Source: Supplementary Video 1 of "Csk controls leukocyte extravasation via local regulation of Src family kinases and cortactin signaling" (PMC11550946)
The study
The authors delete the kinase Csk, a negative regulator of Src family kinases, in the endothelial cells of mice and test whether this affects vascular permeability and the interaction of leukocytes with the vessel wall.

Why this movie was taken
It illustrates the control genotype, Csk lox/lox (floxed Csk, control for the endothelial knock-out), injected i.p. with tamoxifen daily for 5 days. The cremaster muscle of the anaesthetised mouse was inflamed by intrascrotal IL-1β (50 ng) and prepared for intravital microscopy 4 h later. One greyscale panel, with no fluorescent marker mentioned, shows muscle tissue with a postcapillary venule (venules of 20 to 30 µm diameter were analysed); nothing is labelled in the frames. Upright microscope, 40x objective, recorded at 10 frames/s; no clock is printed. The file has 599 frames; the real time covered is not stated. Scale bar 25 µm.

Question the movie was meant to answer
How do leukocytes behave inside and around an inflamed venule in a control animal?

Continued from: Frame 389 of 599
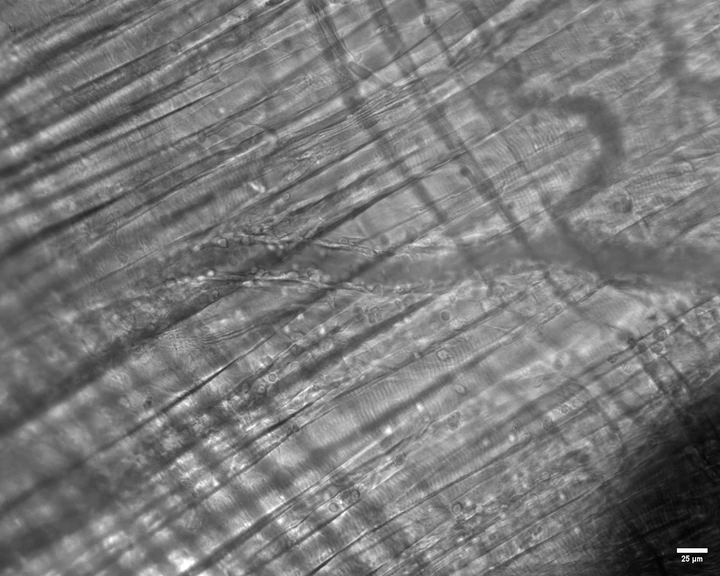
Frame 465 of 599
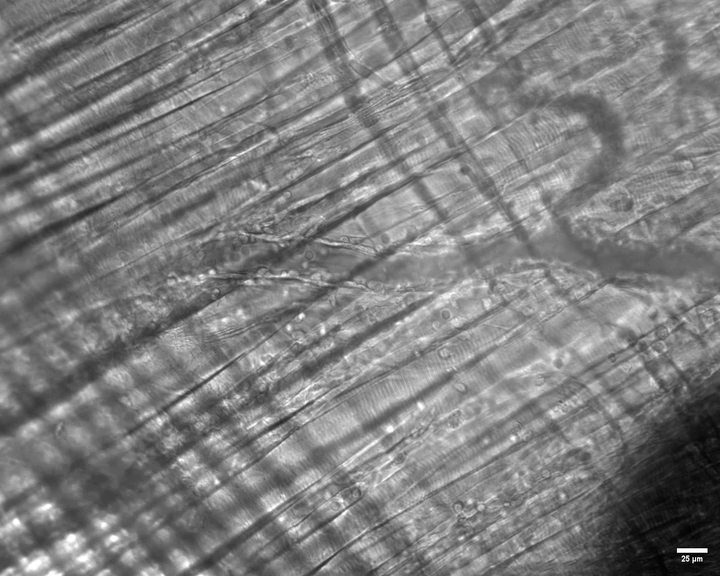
Another leukocyte arrests, this time over the lumen of the far stretch. A dark-rimmed round cell rolls in from the far side, stops within about half a second and then hardly moves for the remaining two to three seconds, while many other cells roll past at about 5 to 25 µm/s. It lies between the wall lines, so it is probably held on the near or far face. The bright cell arrested on the upper wall stays until late in the interval, more than 20 s in all if the frames follow at the recording rate. It then dims in place without rolling away, which could be focus or a change in its shape or depth.

Pale bodies also pass down the side vessel to the venule at a few tens of µm/s, so that vessel drains into it.

The loose body below the venule's far end drifts about 75 µm farther, obliquely across the fibres, at about 10 µm/s. Its changing outline suggests tumbling and shifts of focus. I see no cell crossing the endothelium.

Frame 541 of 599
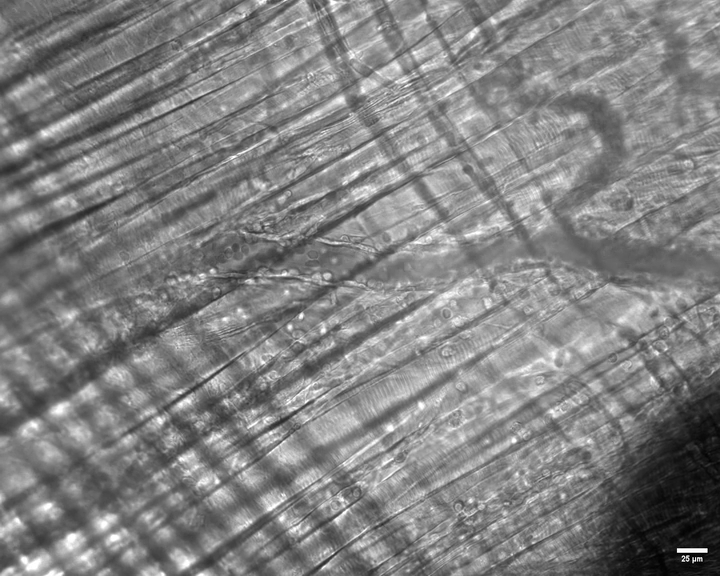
The recently arrested rimmed leukocyte stays on the venule throughout, shifting only 2 to 3 µm. It has now been held for about ten seconds if the frames follow at the recording rate, long enough to be firm adhesion with at most slow crawling. Other dark-rimmed cells between the wall lines, toward the far end, also stay put; muscle detail sharpens with them, so most have come into focus rather than just been captured. Around them leukocytes go on rolling toward the junction, mostly at about 5 to 20 µm/s. Another bright cell slows as it passes along the upper wall but moves on. I see no cell crossing the endothelium.

The loose cell-sized body drifts roughly another 50 µm in about 3.5 s and leaves the recorded area. It neither settled nor slowed, so passive carriage still fits. The single extravascular cells nearer the venule and the distant cluster stay put, while the side vessel keeps its calibre.

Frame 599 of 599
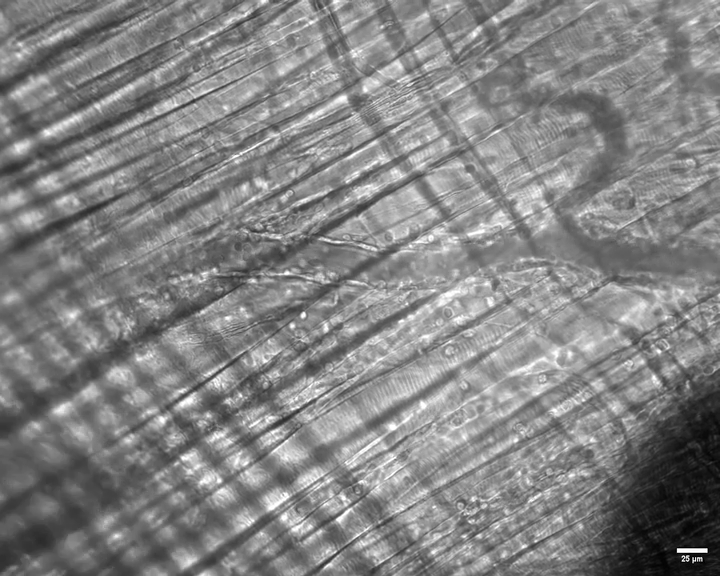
The leukocyte that had arrested over the lumen lets go. Early in this interval it slips a few micrometres, then rolls off toward the junction at about 18 µm/s and is lost from view, after about 12 s of adhesion if the frames follow at the recording rate. Arrest in this vessel can therefore be reversible. Rolling continues to the last frame, and the beaded rows are still on the walls.

The wall lines and the bodies beside them sharpen toward the junction as cells elsewhere fade, which reflects focus. Extravascular cells shift by a few micrometres together, so the tissue moved slightly. The muscle at the far end darkens at the close without its fibres shortening, which gives no sign of contraction.

Overall, this control venule shows rolling, slowing, arrest and release, with stationary wall cells and leukocyte-sized cells outside. I saw no crossing, but a recording of about a minute is short for extravasation. It gives a baseline for the knock-out, and cannot by itself show what endothelial Csk does.

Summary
In inflamed muscle, IL-1β normally makes venular endothelium express selectins and integrin ligands. Leukocytes then roll, arrest, and leave through loosened endothelial junctions, which Src kinases help regulate and Csk restrains. This movie shows the first two steps. Image content changes in every frame, so at 10 frames/s it covers about 60 s.

Throughout, leukocytes roll along the control venule toward and past the side-vessel junction, typically at about 8 to 16 µm/s, while bead-like rows on the walls stay fixed. Cells change state: two leave the upper wall early (frames 25 and 49), one brakes and arrests there (frames 229 to 289) for more than 20 s, and another arrests over the lumen during the interval ending at frame 465 and rolls off about 12 s later. Pale bodies moving down the side vessel show that it drains into the venule. One loose body drifts across the muscle from about 35 s and leaves the view near 50 s. I saw no cell cross the endothelium.

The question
The movie answers this largely for behaviour inside the vessel. In this control venule many leukocytes roll slowly, some stop and some of those let go again, and others stay at the wall for the whole recording (frames 59, 229, 343 and 599). The fixed wall cells are firmly adherent or already beneath the endothelium; the image cannot separate these. Leukocyte-sized cells outside (frames 1, 59, 343) keep their places, so some probably emigrated before recording began.

Transmigration usually takes minutes, so its absence says little. The speeds depend on the stated recording rate. Without the knock-out, a leukocyte marker or a permeability tracer, the movie cannot show what endothelial Csk does.

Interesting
Rolling is uneven: one cell creeps, darts about 20 µm in half a second, then steadies (frame 343). Breaking and re-forming bonds, or collisions with held cells, could cause this. The movement is clear, the cause is not. Blocking E-selectin or β2 integrins while tracking single cells would test it.

A roller slows beside the cell arrested on the upper wall, then moves on (frames 325, 343). Held cells might catch others, or that endothelium might be more adhesive. Two cells at one site are too few to tell. Mapping stops against ICAM-1 and E-selectin staining would separate these.

A dark-centred cell sits in the angle between venule and side vessel (frames 289, 599). It could be a perivascular macrophage or mast cell; in other work, mast cells create hotspots of neutrophil exit (PMC9672103). Its stable position is clear, its identity a guess. CD206 or avidin labelling, then depletion, would test its identity and role.

